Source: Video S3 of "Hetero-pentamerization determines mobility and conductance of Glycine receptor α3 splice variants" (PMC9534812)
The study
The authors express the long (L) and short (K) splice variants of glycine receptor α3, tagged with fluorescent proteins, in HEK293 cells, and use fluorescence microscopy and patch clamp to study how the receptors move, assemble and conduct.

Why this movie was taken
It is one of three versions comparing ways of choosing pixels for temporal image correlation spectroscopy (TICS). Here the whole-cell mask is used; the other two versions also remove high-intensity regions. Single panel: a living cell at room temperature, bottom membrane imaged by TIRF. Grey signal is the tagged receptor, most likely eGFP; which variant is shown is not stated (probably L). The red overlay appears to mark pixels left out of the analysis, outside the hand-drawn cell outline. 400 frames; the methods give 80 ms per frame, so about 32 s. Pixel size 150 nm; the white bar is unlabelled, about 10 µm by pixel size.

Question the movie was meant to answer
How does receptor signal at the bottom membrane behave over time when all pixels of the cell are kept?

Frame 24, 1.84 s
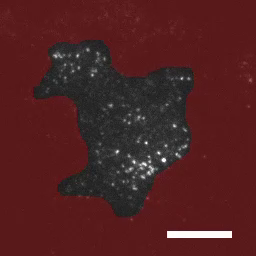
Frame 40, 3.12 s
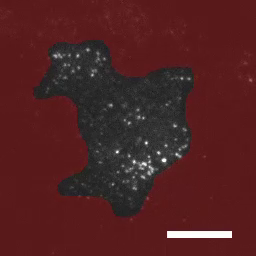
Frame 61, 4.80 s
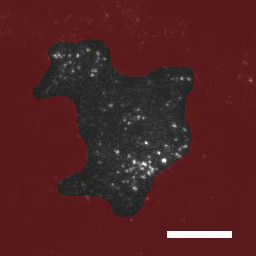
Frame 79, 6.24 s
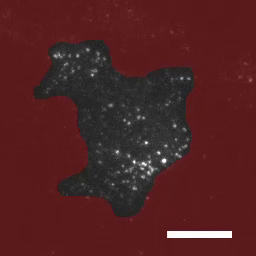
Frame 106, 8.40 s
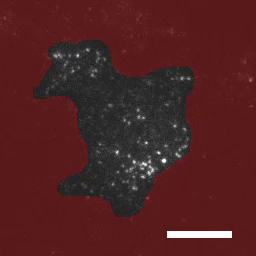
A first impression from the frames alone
One small site repeatedly captures and releases dim receptor spots, with dwells from about 1 s to about 17 s. Receptor signal is strong at this site at about 1.5-2.7 s and strengthens again from 3.4 s. Part of it moves to the isolated punctum at 3.9-4.3 s, and signal returns by 6.8-7.6 s. It then stays about 17 s and leaves sideways at about 24.3-24.7 s, while the punctum 1 µm away stays compact. Weak signal is seen near the site again around 30 s, slightly displaced. Free diffusion should not revisit one spot so often or give dwells this unequal. A membrane trap with weak and strong binding states, or a small vesicle on a tether, would fit. The movement is seen; the identity of the mover and the trap is inference.

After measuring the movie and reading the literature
One receptor spot gains partners, then splits
In one cell, a dim receptor spot that was present from the start brightened and dimmed as signal joined and left it, stayed near double brightness in one compact spot for about 16 s, then separated within about 0.4 s into two similar spots that both moved off; what held them is untested.

Limits first. This is one event in one cell; S6 and S7 repeat the same raw data. The test that would show a trap by revisits came out against it: simulated free movers among static puncta gave 4-10 stepping sites at the denser setting, and the cell has 10 of 84. Mover density could not be calibrated. Whether two units left together by more than chance cannot be tested on one case.

What is seen: a dim spot 1.4 µm from the isolated punctum has fitted brightness of about 31, 95, 55-60, 32, 61-67 and then background, in the same order in three encodings and with no keyframe effect. Blank places give a median of 6 and a 90th percentile of 17. So the site is occupied from the start and until 24.3 s; it does not empty and refill. The first two visits are one stretch, and no return at 30 s clears the floor. The spot crept 165 nm in the long dwell, the most of 58 puncta.

The first gain is not a seen capture. At frame 21 the core jumps from 38 to 81-106 with no approach in the ring around it, and at 2.8-3.4 s signal spreads outward. Vesicle delivery, or arrival from deeper, could look like this. The second gain, at 7-8.5 s, does look lateral: the ring falls as the core rises. A spot beside the punctum persists, so I cannot say the same receptor came back.

The exit is clearest. Over frames 302-307 one compact spot becomes two, each near half the earlier brightness, and both keep moving. The fit test alone is weak, since 77 of 792 fits at other puncta pass because of neighbours, but the one-to-two sequence is visible, and this was the only sharp full loss among 84 puncta. One other place (69,62) shows a mover coming, going and settling, without a clean split.

Best reading: a few receptor units were temporarily held together, by each other or by a small patch, then parted. The holder, unit size and mechanism are untested.

The source paper masks clusters and reports averages; Figs 1-3 and the supplement text show no such event, though the picture of S4C could not be opened. Seconds-long reversible clusters are known for nicotinic receptors, so this is a new case of a known kind. Raw frames, a clathrin marker and counts of splits over many cells would decide the rest.

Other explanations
(a) Vesicle or tubule delivering receptors, about 20% (raised after). For: the first rise is abrupt and in place, then spreads sideways at 2.8-3.4 s (core 116 to 76, ring 11 to 42), as delivery followed by lateral release could look; brief bridging signal to the punctum near 6.7-7 s. Against: no approach is also what a fast mover between frames or out-of-focus arrival would give; the long dwell and 24 s exit show no sustained flash. Not excluded; it may explain the first episode and not the rest.
(b) Chance revisits by free receptors, about 10% for the repeated visits. Came out against the trap argument: real cell 10 of 84 puncta with an upward step and 3 with two or more; simulations gave 4-10 and 0-2 at 0.4 movers/µm², 3-5 and 0-1 at 0.15/µm², D 0.03. Density was assumed, because the density measurement failed its control. The 16 s compact dwell is not expected from free diffusion at 0.03 µm²/s (inference; not simulated separately).
(c) Direct receptor-receptor sticking versus (d) external patch such as a coated pit: not separable here; both inside the best explanation.
(e) Blinking or bleaching: about 6%, mainly for the in-place first rise; cannot make two moving spots.
(f) Focus, drift or codec: about 4%; neighbours stay put and the order repeats in three encodings.

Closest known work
Nearest: PMC6086833 (opened, passages): nicotinic receptors, also pentameric channels; ms confinement sojourns, and nanoclusters assembling and disassembling with lifetimes of about 2.5-3.9 s. Same: reversible seconds-long clusters. Left as new: one event in a glycine receptor α3 cell where a compact spot held about 16 s and its two parts could be followed apart.
PMC5691105 (opened): prion protein and Thy1 stop for about 0.7-1 s; continual recruitment to and departure from clusters is proposed. Differs in protein and time scale.
PMC4648588 (opened): EGFR aggregates while immobile in clathrin-coated pits and can escape.
PMC8395219 (opened): TRPV channels in HEK293, immobile in about 150 nm domains with higher oligomers.
PMC6930922 (opened): review of GlyR/GABA-A diffusion-trapping at gephyrin.
PMC2952625 (opened, passages): TRPM8 confinement, read as vesicle-based.
PMC9534812 (opened): source; averages only.
Earlier GlyR α3 tracking (Notelaers et al., source refs 20, 21) was not found in the searches and not read; it could contain similar tracks.

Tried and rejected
Keyframe artefact, neighbour spill-over and drift: checked, do not explain it. Local flux budget: inconclusive. Mobile-spot density: failed its control (17 detections per frame against 28 in inverted images), discarded. Excess revisits: not above the denser simulation. Two-emitter test as a split detector: not specific, 77 of 792. Abrupt-change scan at threshold 28 gave 66 rises, many from saturated or crowded puncta, so it was used only to locate candidates. (133,177): fading beside diffuse streaks, not a case; (69,62): repeated visits and a settling, no clean split. Not run: chance rate of two units leaving together (needs many events), brightness calibration, raw data, markers.

